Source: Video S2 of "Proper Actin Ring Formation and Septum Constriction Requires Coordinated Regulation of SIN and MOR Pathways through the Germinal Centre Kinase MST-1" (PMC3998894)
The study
Fungal hyphae are divided by cross walls (septa) that keep a pore between neighbouring compartments. The authors ask what the germinal centre kinase MST-1 does in septum formation and in two kinase networks, SIN and MOR, by comparing wild type with a strain lacking mst-1.

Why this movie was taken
It is the wild-type reference for the same imaging in the mutant. Living wild-type hyphae express BNI-1-GFP (green), a functional fusion of the only formin in N. crassa, used to follow the septal actomyosin apparatus. Calcofluor White (blue) stains the cell wall. Single panel: a 4D reconstruction, meaning confocal z-stacks rendered in 3D at each time point and viewed at an angle, with x and y axis arrows at lower right. Stacks are 120 s apart; the printed clock (min:s) runs from 00:00 to 10:00, time points 1 to 6. No scale bar is given.

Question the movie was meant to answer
Where is BNI-1 at a septation site in wild type, and how do its arrangement and position relative to the cell wall change over time, if at all?

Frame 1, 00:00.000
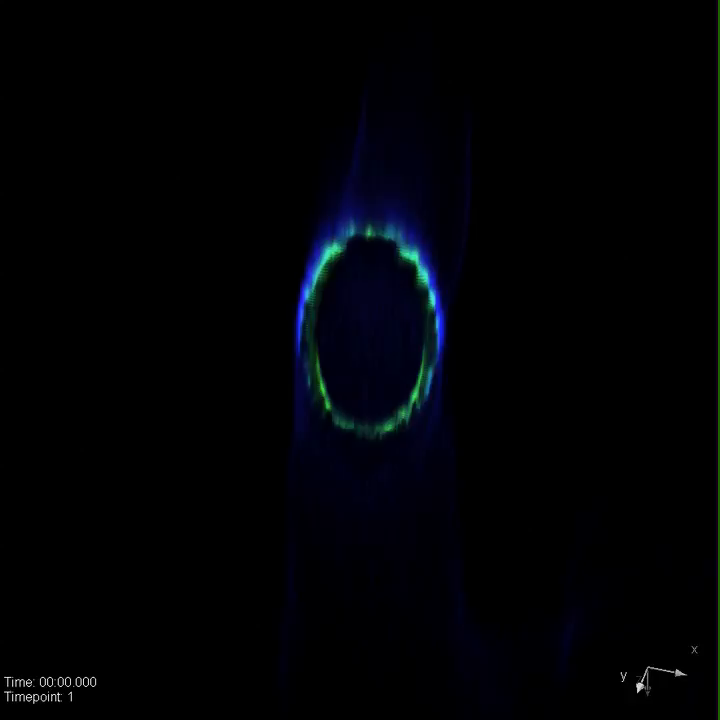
Neurospora hyphae are tubes of shared cytoplasm, subdivided by septa that grow inward from the side wall but leave a central pore. In other work on this fungus, a tangle of actin cables, tropomyosin and myosin II gathers first at the cortex; the formin BNI-1 and the anillin-like BUD-4 join only as the tangle compacts into a ring, and chitin synthase then travels with the growing septum edge (PMC4011870). SIN and MOR kinase signalling helps control when and where this happens. BNI-1-GFP therefore reports where the formin sits, not actin or contraction directly, while Calcofluor reports wall polymers, mainly chitin. This wild-type hypha sets the normal pattern against which loss of MST-1 can be judged.

The hypha has already assembled its septation apparatus: BNI-1 forms one essentially closed cortical ring spanning most of the tube's width, with a wide open lumen. Calcofluor is much brighter just outside the ring than along the neighbouring side walls, so wall synthesis has probably begun here, with BNI-1 at its inner edge. The ring's oval shape and uneven brightness may largely reflect the oblique rendering and poorer axial resolution. Clock zero is therefore after ring assembly; whether the ring is already constricting cannot be told from one time point.

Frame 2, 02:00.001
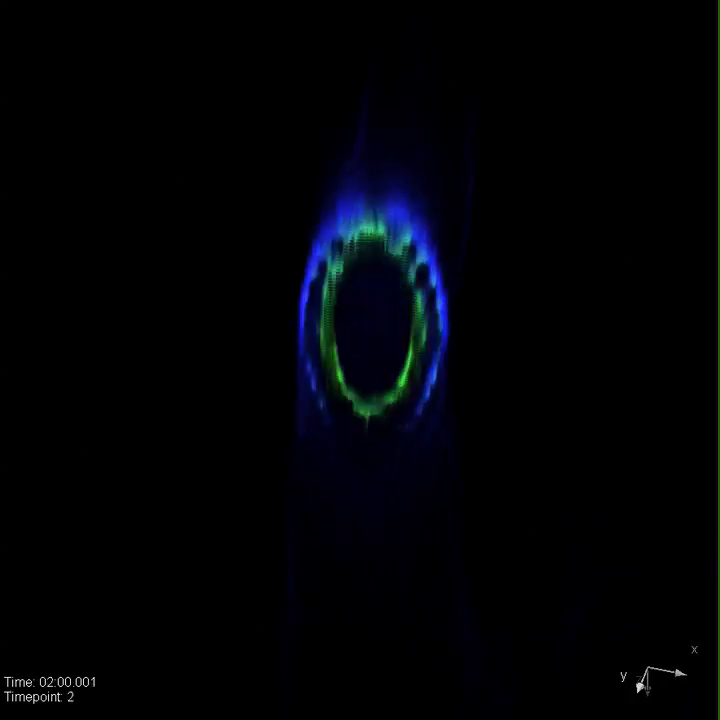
The ring is now constricting, which settles the question left open at clock zero. BNI-1 has moved inward as one closed ring, and its lumen is nearly 30% narrower across the hypha, while the outer Calcofluor rim has kept its width. The hypha itself has therefore not narrowed; the formin has left the side wall with the advancing edge of the septum. Myosin II probably draws the actin ring inward while formin at that edge keeps renewing filaments, although neither actin nor myosin is labelled here.

Wall polymer is accumulating behind it: Calcofluor is brighter on the far side and extends farther around the septum's base. Along the flanks a dimmer zone now separates this rim from BNI-1. It is not empty: its dye signal, though far below the rim's, is at least twice that in the open lumen. It probably holds membrane and young, thin wall that binds little dye, so wall building seems to follow close behind the ring, although light spreading from the bright rim could add to this signal. The two signals remain closer on the far side, where axial blur makes spacing unreliable.

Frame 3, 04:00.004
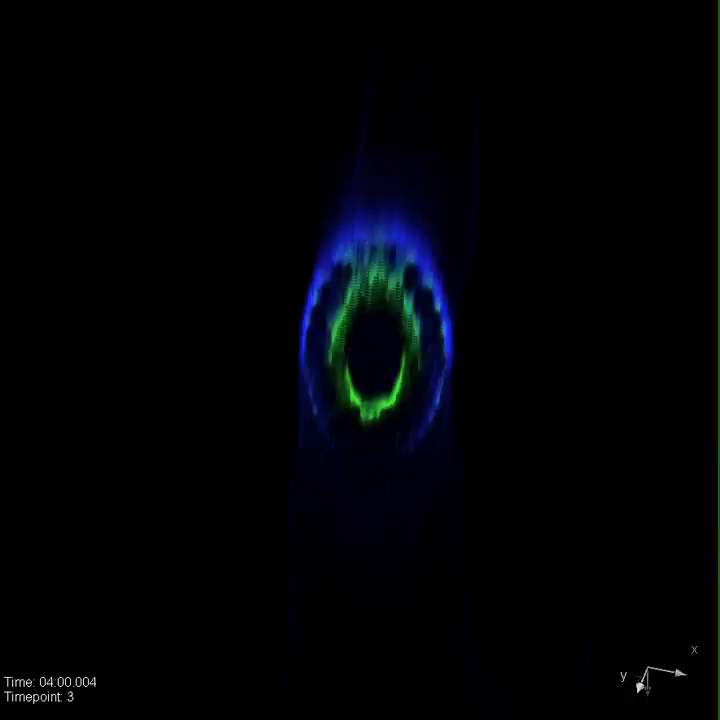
The actomyosin apparatus keeps closing: the BNI-1 ring remains continuous and its lumen has lost about another quarter of its width. That is a little over half the absolute step of the first interval, so closure has slowed after a fast start, with no sign of stalling or of the ring breaking. The Calcofluor rim keeps its width, so the septum is advancing inside an unchanged hypha.

The BNI-1 band is also changing shape. Its inner edge has advanced slightly farther than its outer edge on the flanks, and on the far side the band has spread widely, while its near arc is brighter. The total GFP signal has not fallen although the circumference has, so formin is probably being concentrated, with some trailing on the new septal membrane; fresh recruitment could add to this, and spread along the hyphal axis would look similar in this oblique view.

The dimmer zone on the flanks has widened, while the rim has not brightened further. Its weak dye signal is still about three times that in the lumen, so thin wall probably already fills it behind the formin.

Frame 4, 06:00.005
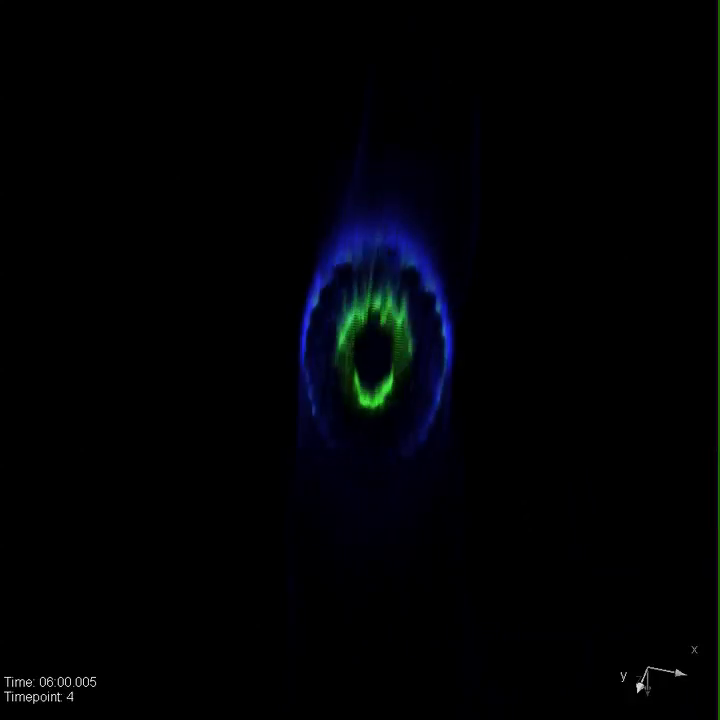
The septal ring is still closing, at much the same pace as in the last interval: the BNI-1 lumen has lost about 30% of its remaining width, in an absolute step close to the previous one. After its fast start the ring is thus advancing steadily, with no sign yet that filament crowding or the young septum is holding it back.

BNI-1's outer edge has now moved inward nearly as far as its inner edge, so the band has almost stopped broadening. On the far side, formin has also cleared much of the zone next to the wall, opening a gap there too. Formin thus travels with the closing edge rather than staying along the whole septum, as reported in other Neurospora work, where it is excluded from the rest of the septal plate (PMC4011870). The trailing pool was probably pulled inward or released and re-recruited, which GFP intensity alone cannot separate.

The Calcofluor rim keeps its width and is dimmer all around, as are the plain side walls, so bleaching probably explains much of this. The wider gap comes from BNI-1 leaving the side wall. On the flanks, faint dye signal about three times that in the open lumen fills the space between rim and ring, so thin septal wall probably already lies there.

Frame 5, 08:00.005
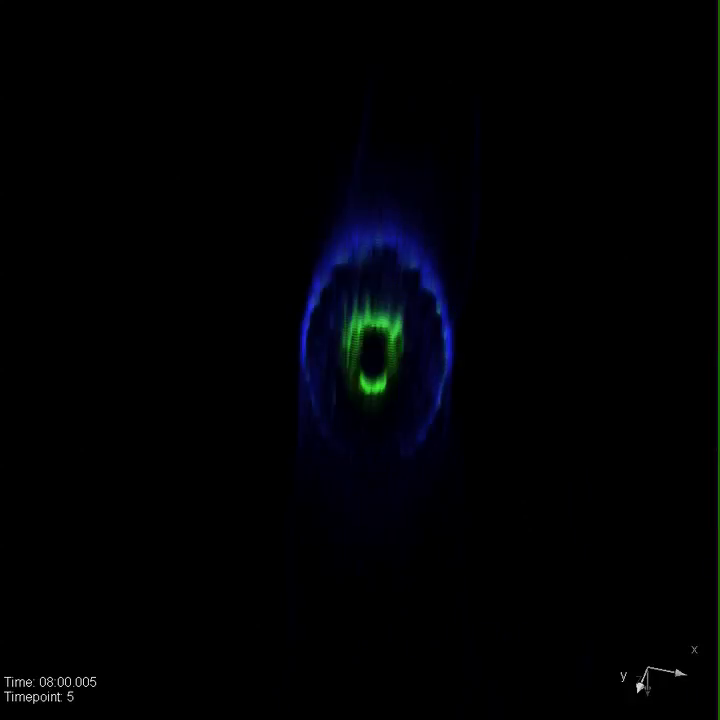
The septal ring keeps constricting but more slowly. The BNI-1 lumen loses about a third of its remaining width, but the absolute step is only about two thirds of the last. The ring may be nearing the size of the future pore, or meeting more resistance from filament crowding or the young septum; because each step is a larger share of a smaller hole, the fall in speed alone does not show resistance. The lumen is still clearly open, so its final size is unknown.

BNI-1's outer edge has moved in with its inner edge, and the far side has lost most of the signal trailing toward the wall. A band of similar width and brightness now runs around a shorter circumference, so total formin signal has fallen, by about a quarter. Some BNI-1 is probably released as the ring shrinks; bleaching could contribute, though alone it would also have dimmed the band.

The Calcofluor rim stays put and does not brighten. Behind the formin, faint dye signal runs almost evenly from rim to ring on the flanks, three to four times that in the lumen, so the septal plane there probably carries thin wall.

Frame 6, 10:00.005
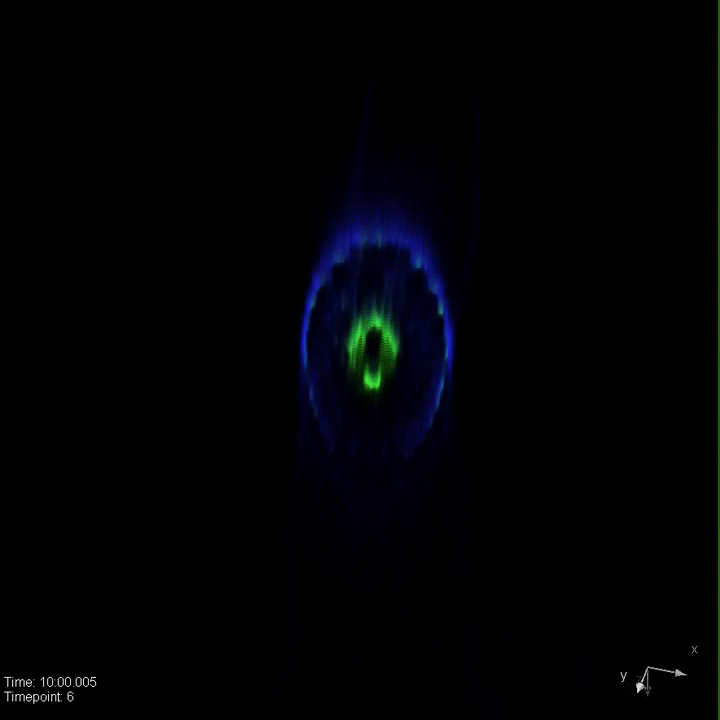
The septal ring is still constricting at 10:00. The BNI-1 lumen has lost nearly half of its remaining width, an absolute step about the same as the last, so closure has not clearly slowed further or reached a plateau. The hole left is about a tenth of the Calcofluor rim's width and lies close to the middle of the hypha. It looks slit-like, but axial blur probably stretches it, so this is not evidence of a slit-shaped pore.

BNI-1's outer edge moved in slightly less than its inner edge, so the flanking band has thickened slightly, probably because formin and filaments crowd as the circumference shrinks. The formin now occupies about the inner third of the septum's width, as described for late septa in other Neurospora work (PMC4011870).

The Calcofluor rim has not moved. On the flanks, faint, nearly even dye signal, several times that in the small hole, covers the septal plane out to the rim, as expected of a thin plate of wall. The slight GFP-channel signal along the rim's inner margin has been there since 02:00, at a roughly constant fraction of the dye signal, so dye bleed-through is more likely than formin left behind.

Wild-type formin thus stays in one coherent, centred ring at the closing edge for ten minutes; by 10:00 neither a final pore size nor ring disassembly has been reached.

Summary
Neurospora hyphae divide their shared cytoplasm by closing a septum inward around a central pore. In other Neurospora work, an actin and myosin II tangle compacts into the closing ring, formin joins during that compaction, and chitin synthase follows the growing edge (PMC4011870); here only the formin BNI-1 and the Calcofluor-stained wall are visible. At 00:00 BNI-1 already forms a closed ring just inside a bright wall rim, so site selection and ring assembly came earlier. By 02:00 the ring has left the side wall, and the rim has brightened on the far side as wall polymer probably accumulates at the septum's base. The ring stays whole while its lumen shrinks from about three quarters of the rim's width to about a tenth at 10:00. The first step is the largest; the next two are similar, at a little over half of it, and those after 06:00 are smaller again. BNI-1's band broadens around 04:00, then its trailing signal clears from the far side by 08:00. The hypha keeps its width, so the septum grows inside it, and faint dye signal fills the plane behind the ring. The recording runs on to 18:00: the hole narrows once more by 12:00, to under a tenth of the rim's width, and then hardly changes, near the limit of what the rendering resolves. The surrounding BNI-1 contracts to a smaller, weaker ring, still present at 18:00.

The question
In wild type, BNI-1 sits in one coherent ring in the septal plane, and this ring constricts toward the middle of the hypha. At 00:00 it lies against the inside of the Calcofluor rim; at 02:00 it has separated along the flanks; from 06:00 to 10:00 it is a compact, roughly central ring well away from a stationary rim; from 12:00 it surrounds a small, nearly constant hole, probably the future pore. The movie answers the question clearly for arrangement and position, with 00:00, 02:00, 10:00 and 18:00 the most telling frames. It answers only partly how formin relates to new septal wall, because that wall stains faintly. Ring assembly and the final loss of BNI-1 are missing, and only one septum is shown. In the paper's companion movie of the mutant lacking mst-1, the ring is open on one side and closes off-centre, which makes the closed, centred wild-type ring the informative contrast.

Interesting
1. Absolute closure speed falls as the ring shrinks. If speed simply scaled with remaining circumference, each interval would remove a constant fraction of the lumen; instead the fraction is about a quarter to a third at first and nearly half from 08:00 to 10:00. That lies between proportional and constant-speed closure, the latter being roughly what C. elegans embryos show (PMC6063732). The slowing is fairly certain for this septum, its cause unknown. Closure also takes longer than the roughly five and a half minutes reported from membrane ingrowth to septum completion elsewhere in Neurospora (PMC4011870); dye, light or temperature could matter. Faster imaging of many septa, with myosin II labelled and dye-free controls, would help.

2. The septal plane stains far more weakly than the rim, yet several times more than the open lumen, from 04:00 onward on the flanks. Young septal wall is probably present right behind the ring but thin or poor in dye-binding chitin; poor dye access and rim haze are alternatives, so confidence is moderate. Rim dimming after 04:00 is matched by plain side walls and is probably largely bleaching. Tagged chitin and glucan synthases, fresh staining at fixed stages and electron microscopy would test this.

3. BNI-1 probably leaves the ring during and after closure: total GFP signal falls from 04:00 while the band stays bright to 10:00, then drops by roughly half by 18:00 around a nearly constant hole. Bleaching must contribute to the late fall. Other work reports that formin disappears once septation is complete (PMC4011870). Faint GFP-channel signal along the rim, present since 02:00, is more likely dye bleed-through than formin left behind. Bleach-corrected totals, FRAP and an untagged control would test this.

